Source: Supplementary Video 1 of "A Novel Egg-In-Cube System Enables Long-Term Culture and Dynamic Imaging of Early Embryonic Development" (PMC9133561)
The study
The authors transfer the contents of quail eggs into small cubes (24 × 24 × 18 mm) with a polycarbonate frame and clear, oxygen-permeable PDMS walls, keeping the embryo on its own yolk, and test the cube for culture and for several kinds of microscopy.

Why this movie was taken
It is part of the basic test of long-term culture. A wild-type quail egg was transferred unincubated (stage EGK-X, day 0) to a cube with an air gap of about 5 mm above the embryo, and kept in air (20.9% O2) in a custom incubator at 37–38°C. The embryo shown was chosen as an example from six cubes. Single brightfield view of the dorsal side, anterior at the top, by phone camera in white light; no fluorescent marker, natural colours. Images were captured every 5 min; the file has fewer distinct frames than this would give. Printed labels run from Day 1 to Day 12. At about 96 h the cube was repositioned and the lighting readjusted. Scale bar 5 mm.

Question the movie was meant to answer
How do the embryo, its blood vessels and the yolk change over days of culture in the cube?

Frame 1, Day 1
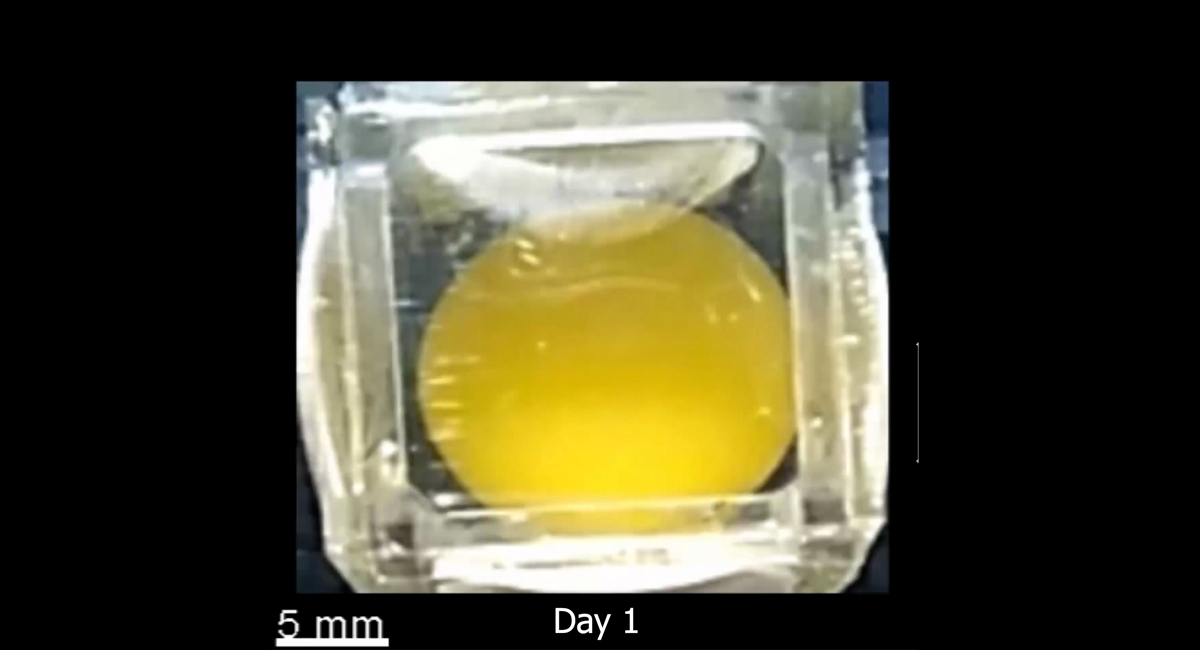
A quail embryo starts as a flat disc of cells, the blastoderm, lying on a single huge yolk inside the vitelline membrane, with albumen around it. At EGK-X, the stage at transfer, this disc normally has a thin central area pellucida, which forms the embryo, and a surrounding area opaca, whose rim cells crawl outward on the vitelline membrane. From other work on bird embryos, gastrulation then supplies mesoderm, blood islands form in the extraembryonic region, and once the heart beats, on about the second day, vitelline vessels carry yolk nutrients and oxygen to the embryo. Later the allantois takes over much of the gas exchange. The cube replaces the porous shell with oxygen-permeable PDMS and an air gap, so the experiment asks whether this sequence can proceed on the embryo's own yolk, though without the shell's calcium.

At present the system is still avascular as far as this view can show: no red vessels, blood ring or embryonic body can be seen on the yolk. The yolk is rounded and smooth-edged with no visible leakage, so the vitelline membrane probably survived transfer. The blastoderm is probably the very faint, slightly paler patch, roughly 3–4 mm wide, on the middle of the yolk's upper face; its contrast is too low to draw a firm margin.

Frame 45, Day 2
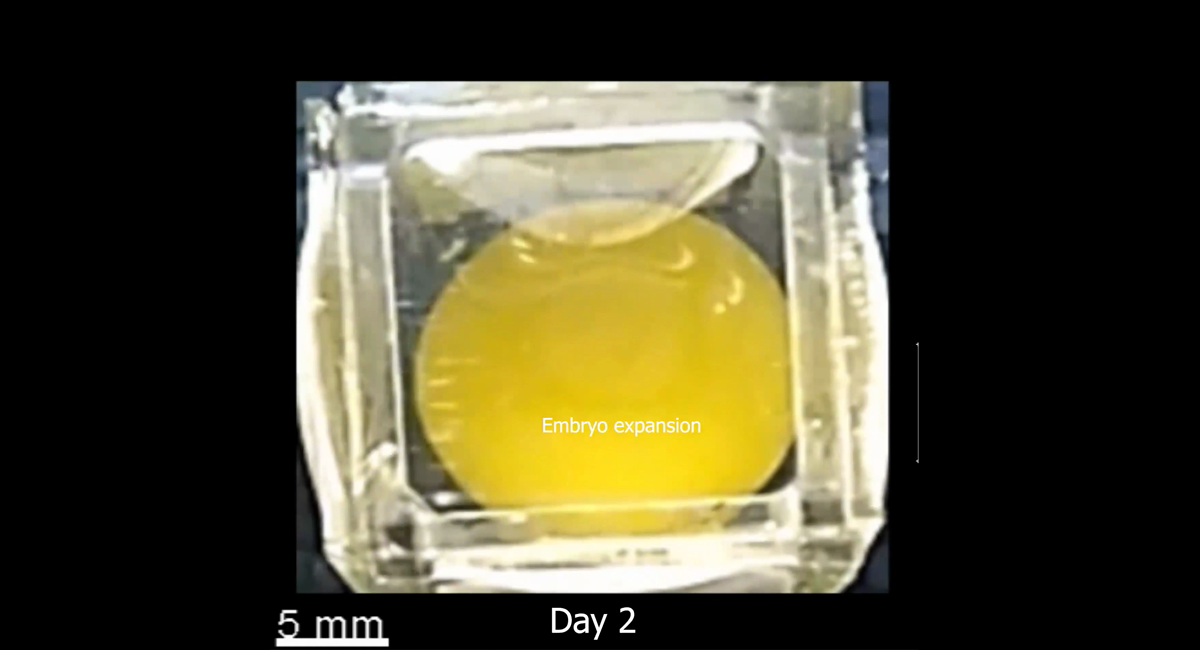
The blastoderm is spreading over the yolk by epiboly. The authors label this interval "Embryo expansion", and the faint paler disc becomes clearer and widens to about 6 mm. Its posterior border advances about 2 mm in roughly 12 hours, with smaller gains at the sides; its anterior border lies beneath a reflection and cannot be followed. The steady outward movement of a continuous border makes changing light an unlikely explanation.

In chick, only a narrow band of edge cells at the rim of the area opaca grips the inner vitelline membrane and crawls outward (PMC9490332), pulling the sheet taut while cells divide behind it. This enlarges the surface for taking up yolk and prepares the ground for vessels. The blastoderm also pumps ions, and water follows from the albumen to form subembryonic fluid, which may add to the disc's paleness.

No red vessels are visible yet, so any blood islands or early circulation remain below detection. The yolk keeps its smooth outline, consistent with an intact vitelline membrane.

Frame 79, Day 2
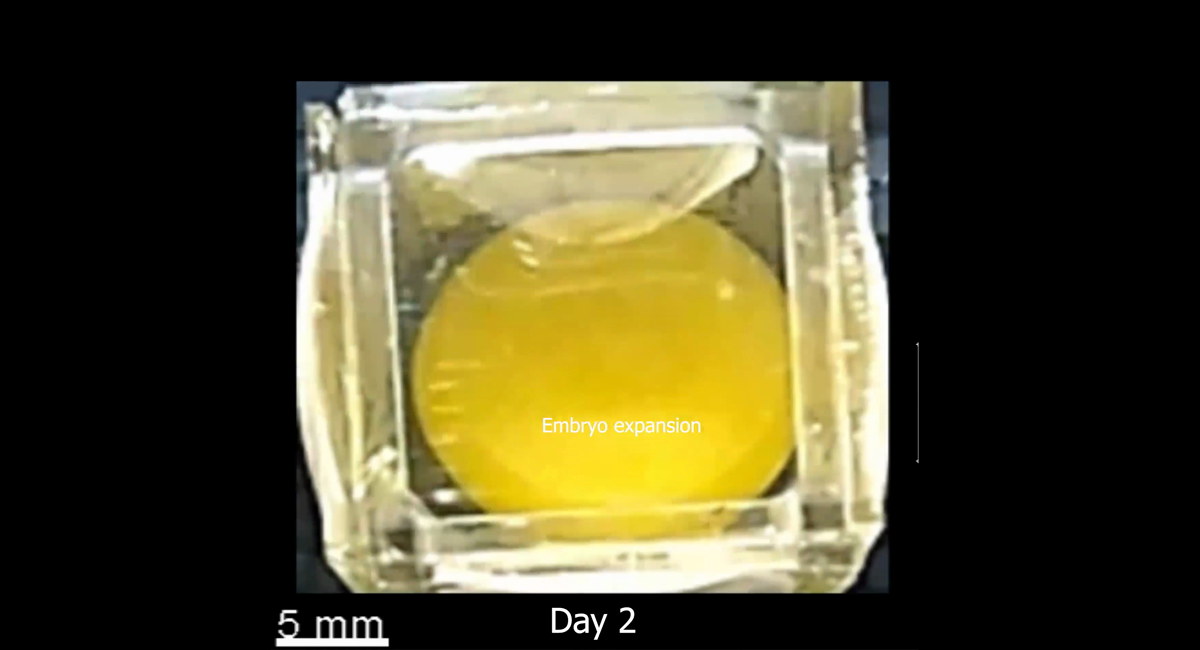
The blastoderm keeps spreading and now covers much of the yolk's upper face. The pale disc widens from about 6 mm to at least 8 mm as its side borders move apart, until its contrast fades across the middle. By the end a curved margin appears close to the posterior rim, with deeper yellow, uncovered yolk outside it. The light turns warmer just then, but the margin has the position expected if the disc's earlier advance continued. The line across the anterior yolk is a reflection from the moist surface rather than part of this margin.

In chick, the free edge reaches the yolk's equator on about day 2 while the mesoderm-bearing area vasculosa is still small (PMC11785533), so the outermost sheet is only ectoderm and endoderm. Blood islands would form in the inner zone, which would explain a wide sheet without visible blood. No red vessels or embryonic body can be resolved; the slightly more orange yolk is not evidence of haemoglobin, because the surroundings warm too.

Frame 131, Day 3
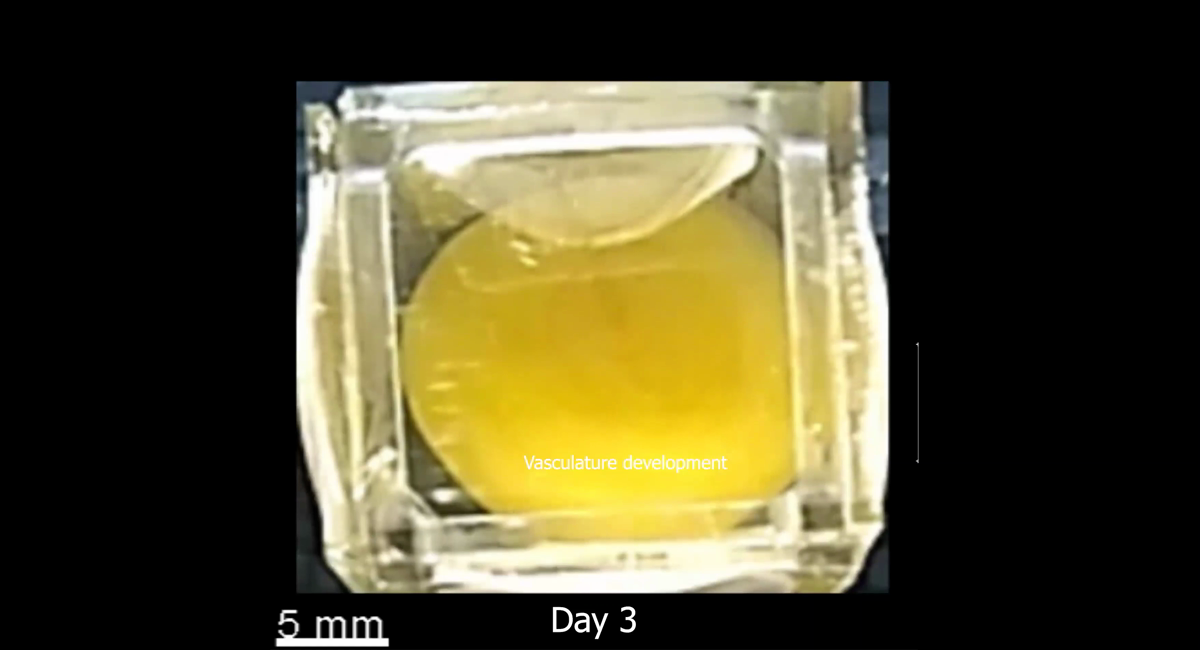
A second, inner front is now spreading behind the first. The blastoderm's outer margin reaches the visible posterior rim of the yolk early in the interval and passes from view. Meanwhile a darker zone with a curved border appears on the central yolk and widens steadily, its side border advancing about 3 mm in roughly 17 hours. This is probably the early area vasculosa, the region where mesoderm and blood islands have invaded; the authors now label the view "Vasculature development". The zone deepens to orange-brown in the second half without a matching change in the surroundings.

A faint dark streak forms near the zone's anterior midline. No vessel or beating heart is resolved, so it could be the embryo's body or blood within it. In other bird embryos, blood islands and endothelial cells form a plexus in this zone, and flow then remodels it into vitelline arteries and veins.

The yolk also broadens, its free side moving nearly a millimetre toward the wall, mostly late. Water drawn from albumen into subembryonic fluid, plus a weakening vitelline membrane, probably lets it swell and flatten.

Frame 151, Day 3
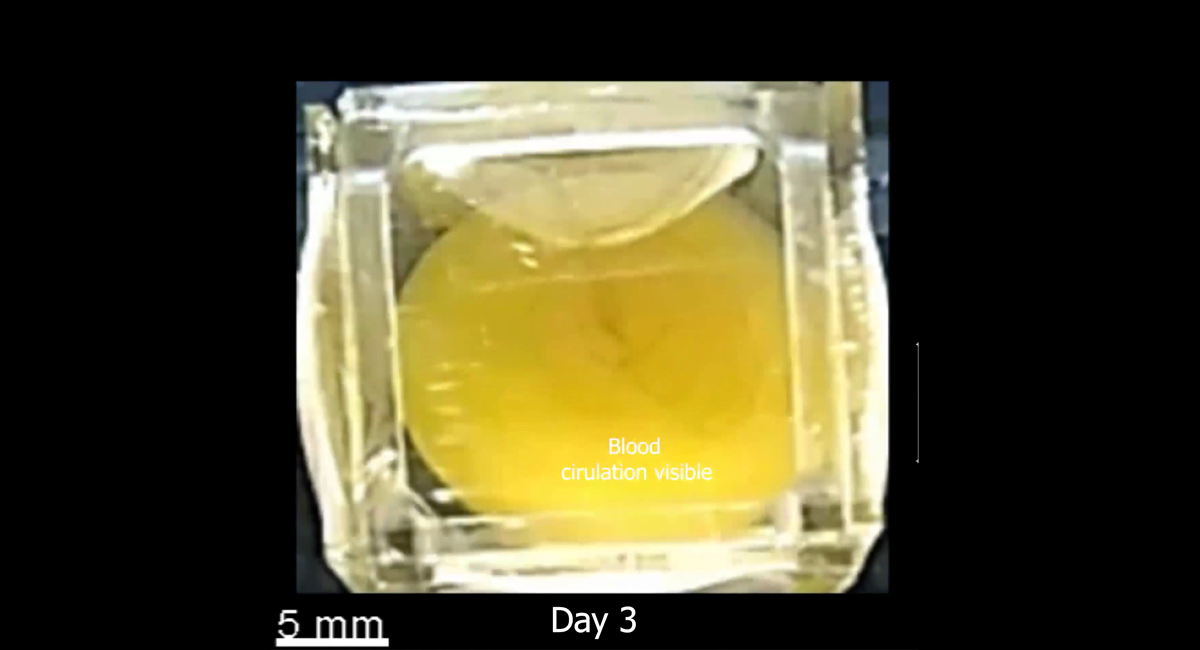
The embryo now has enough blood in its yolk-sac vessels for them to show: the faint midline streak darkens steadily, then extends posteriorly and forks into thin dark lines late in the interval. Its lighting is similar at the start and end, so the gain is probably real haemoglobin contrast. This strengthens the early area vasculosa reading, although the anterior part of the streak may still include the embryo's body.

A faint curved border also emerges around the posterior side of this zone, roughly 10 mm across. It could be the sinus terminalis, the ring vessel that collects blood at the vascular margin. In other bird embryos, heartbeat-driven flow enlarges well-perfused plexus channels and prunes others, making a few trunks stand out. The authors label it "Blood circulation visible", but neither moving blood nor a heartbeat is resolved here.

The yolk spreads further and now presses along more of the side wall, consistent with continued swelling and flattening, with no visible leakage.

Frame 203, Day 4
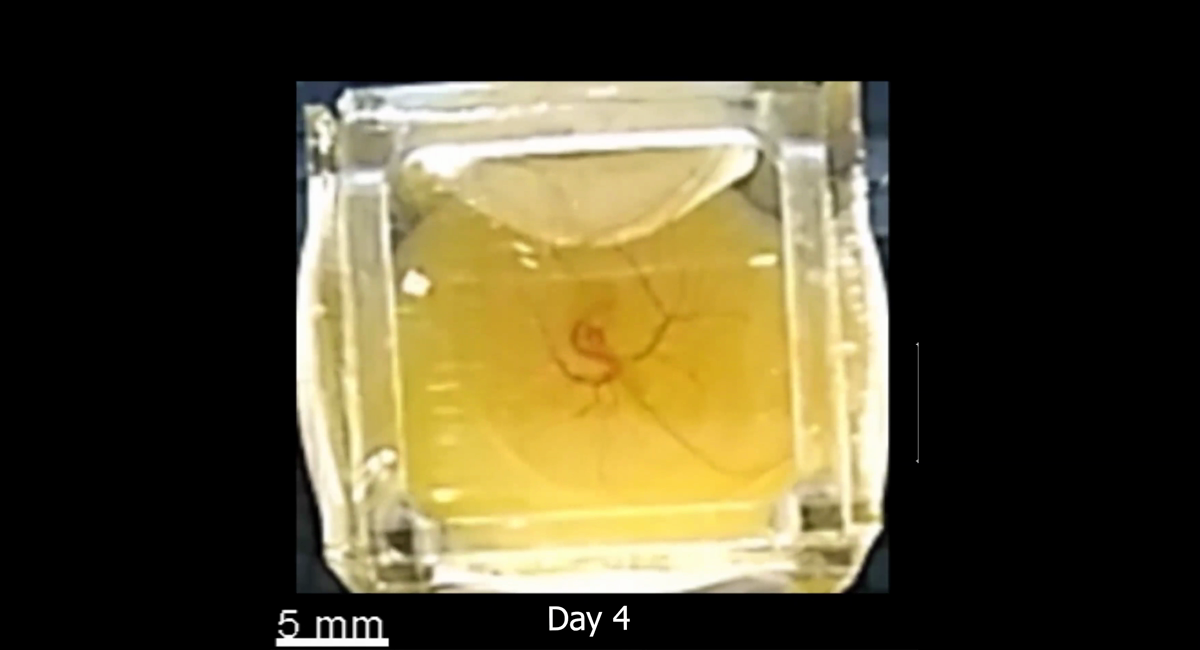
The heart is probably now driving substantial flow through both embryo and yolk sac, because blood outlines the embryo's curled body and several branching trunks. The streak I left ambiguous was therefore mostly the embryo: it thickens, bends into an S about 3 mm long and reddens most late in the interval. A dark spot in its anterior curve, which later looks redder, is probably heart, though an eye is possible.

Paired trunks branch from either side of the mid-body, where vitelline arteries leave in other bird embryos; the long channel running posteriorly to one side is more likely a vein. Their thickening and new side branches fit flow-driven remodelling of the plexus. The curved posterior border also moves about 3 mm outward, so the vascular area is spreading and widening its surface for yolk uptake and gas exchange.

The yolk fills its last visible posterior corner, consistent with continued flattening. No beat or moving blood is resolved.

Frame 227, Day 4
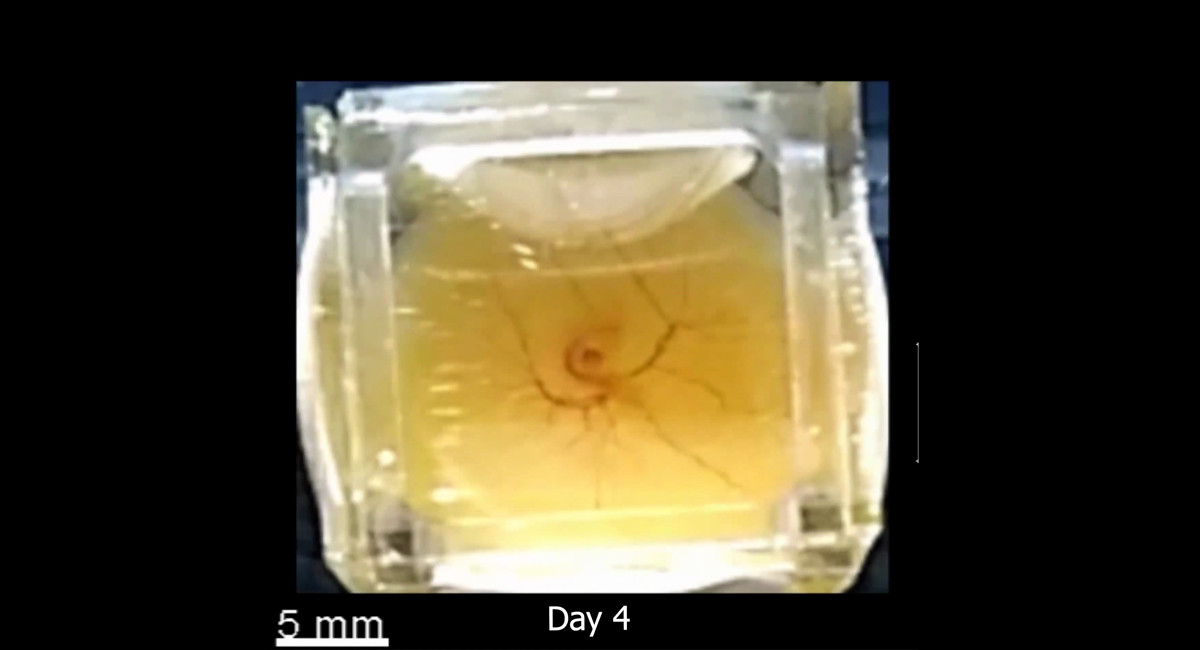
The yolk-sac circulation is maturing from a few trunks into a branched tree, probably because the growing heart is pushing more blood through it. Both lateral trunks, likely the vitelline arteries, darken and thicken. One also lengthens toward the anterior and sweeps about 1 mm away from the embryo, while finer branches appear around both and posteriorly. The light dims early on, but the branches keep gaining definition afterward, so this is probably real growth and filling. In other bird embryos, flow widens well-perfused channels while new capillaries sprout between them, increasing the surface for yolk uptake and gas exchange.

The embryo's S-shaped outline becomes a tighter C, which fits progressive flexure of the head and neck. The spot within its curve becomes compact and dark; heart remains possible, but retinal pigment usually begins around this age, so I would now weigh the eye equally.

The curved posterior border fades from view, perhaps having spread past the visible yolk, although glare there could hide it.

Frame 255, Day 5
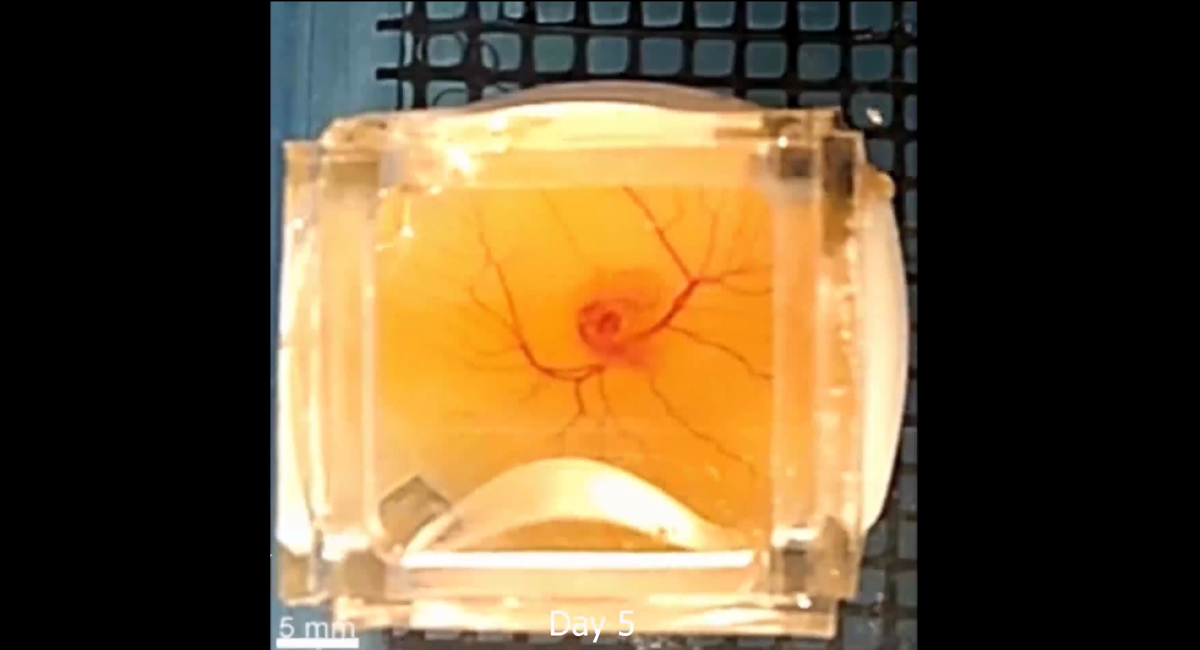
The yolk-sac arteries are still growing and filling, while the embryo remains flexed into a tight C. Before the cube was repositioned, the long trunk that curves anteriorly gained a second outer branch, and a side branch of the opposite, short forked trunk became traceable farther toward the wall. The same branches survive the move, so perfusion apparently continued without visible bleeding. In other bird embryos, rising flow widens favoured channels while new capillaries fill between them, extending yolk uptake and gas exchange.

The embryo and its trunks also drift together by about 1 mm, mostly posteriorly, before the move. This probably reflects the yolk and its membranes shifting as they flatten, rather than the embryo moving itself.

The central spot now appears deep red instead of near-black, which tips me back toward blood-filled heart, though eye is not excluded. A new pink patch near the tail could be early allantois or trunk tissue. Changed lighting explains much of the reddening, and the printed scale no longer agrees with the cube's size, so I infer no growth rate.

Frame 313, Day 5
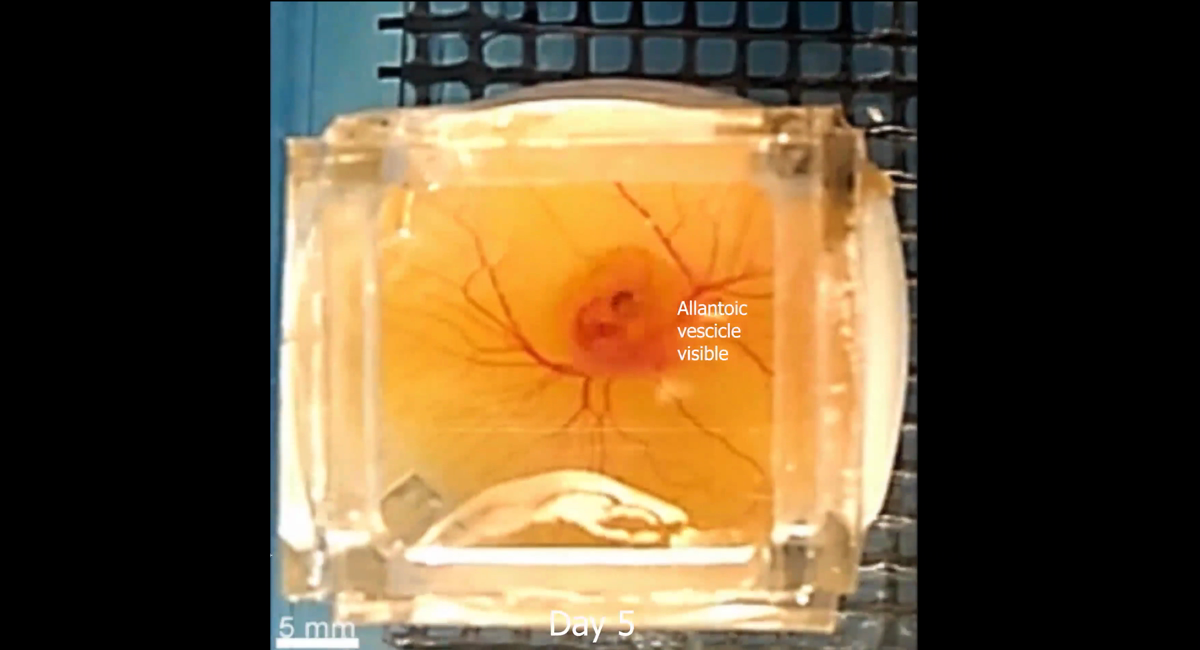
The embryo is extending its allantois, probably, and has begun to move. The authors label the "Allantoic vescicle visible", and the pink patch I left open enlarges and reddens into a rounded mass that by the end veils the inner parts of both artery trunks, so tissue probably lies above the yolk-sac vessels. A translucent lobe also stands out anteriorly; it may be allantois, head or amnion. In other bird embryos, the allantois, a fluid-filled outgrowth of the hindgut that stores waste, later fuses with the chorion and becomes the main gas-exchange surface, but that fusion cannot be seen here.

From about the middle of the interval the embryo's outline, lobe and dark spots change pose between one view and the next, while the yolk-sac vessels around it stay nearly still. This fits early muscle activity or contractions of the amnion, which could each rock the body.

A second spot appears anterior to the deep-red one, grey at first and nearly black by the end. It is probably the pigmenting eye, which favours heart for the red spot, though pooled blood is possible.

The yolk-sac tree is still filling: side branches of one trunk lengthen, and fine posterior branches become traceable farther.

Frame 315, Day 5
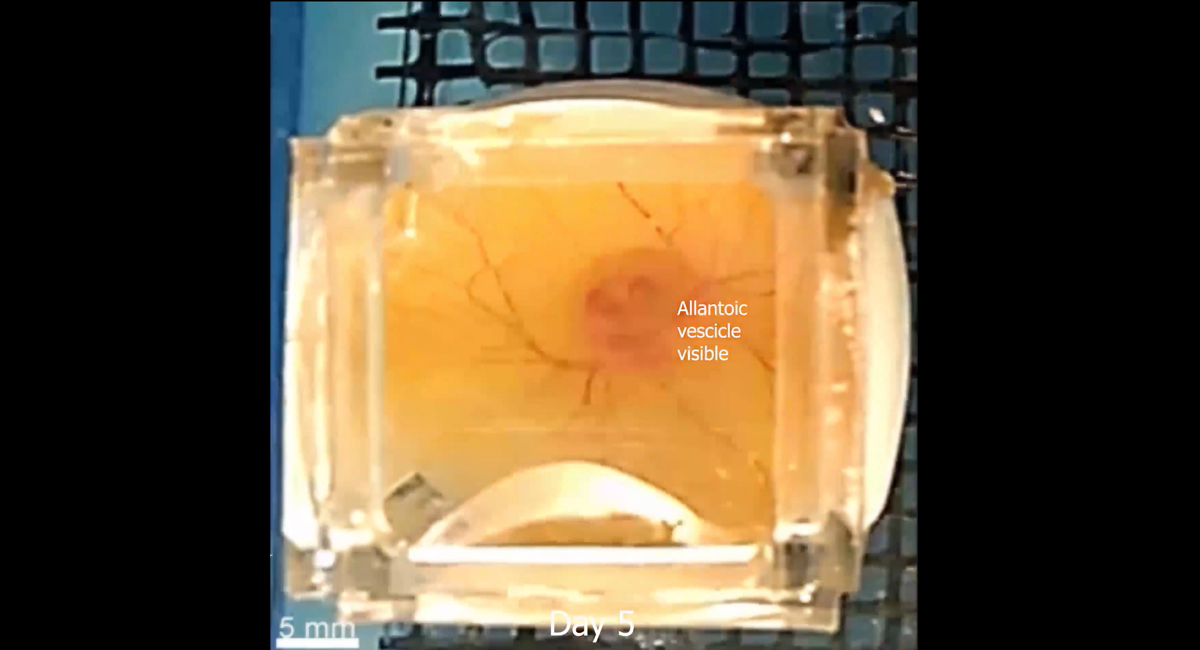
A pale haze briefly hides the embryo and its vessels, so this short step says little about growth. The fine branches fade, the posterior vessels nearly vanish and the embryo pales with them; a veil over everything at once points to moisture or changed light in the cube, not to loss of blood from one part of the circulation. The main trunks keep their paths. Reduced filling cannot be excluded from this view alone, since no heartbeat or flow is resolved.

The embryo has again changed pose: its outline and the two dark spots, still probable eye and heart, sit differently from the step before. The pink tissue and the translucent lobe seem to reach farther over the root of the multiply branched artery. A fluid-filled allantois lying above the yolk-sac circulation would do this as it expands, but within less than an hour, and with a blurred edge, rocking of the body is the likelier cause.

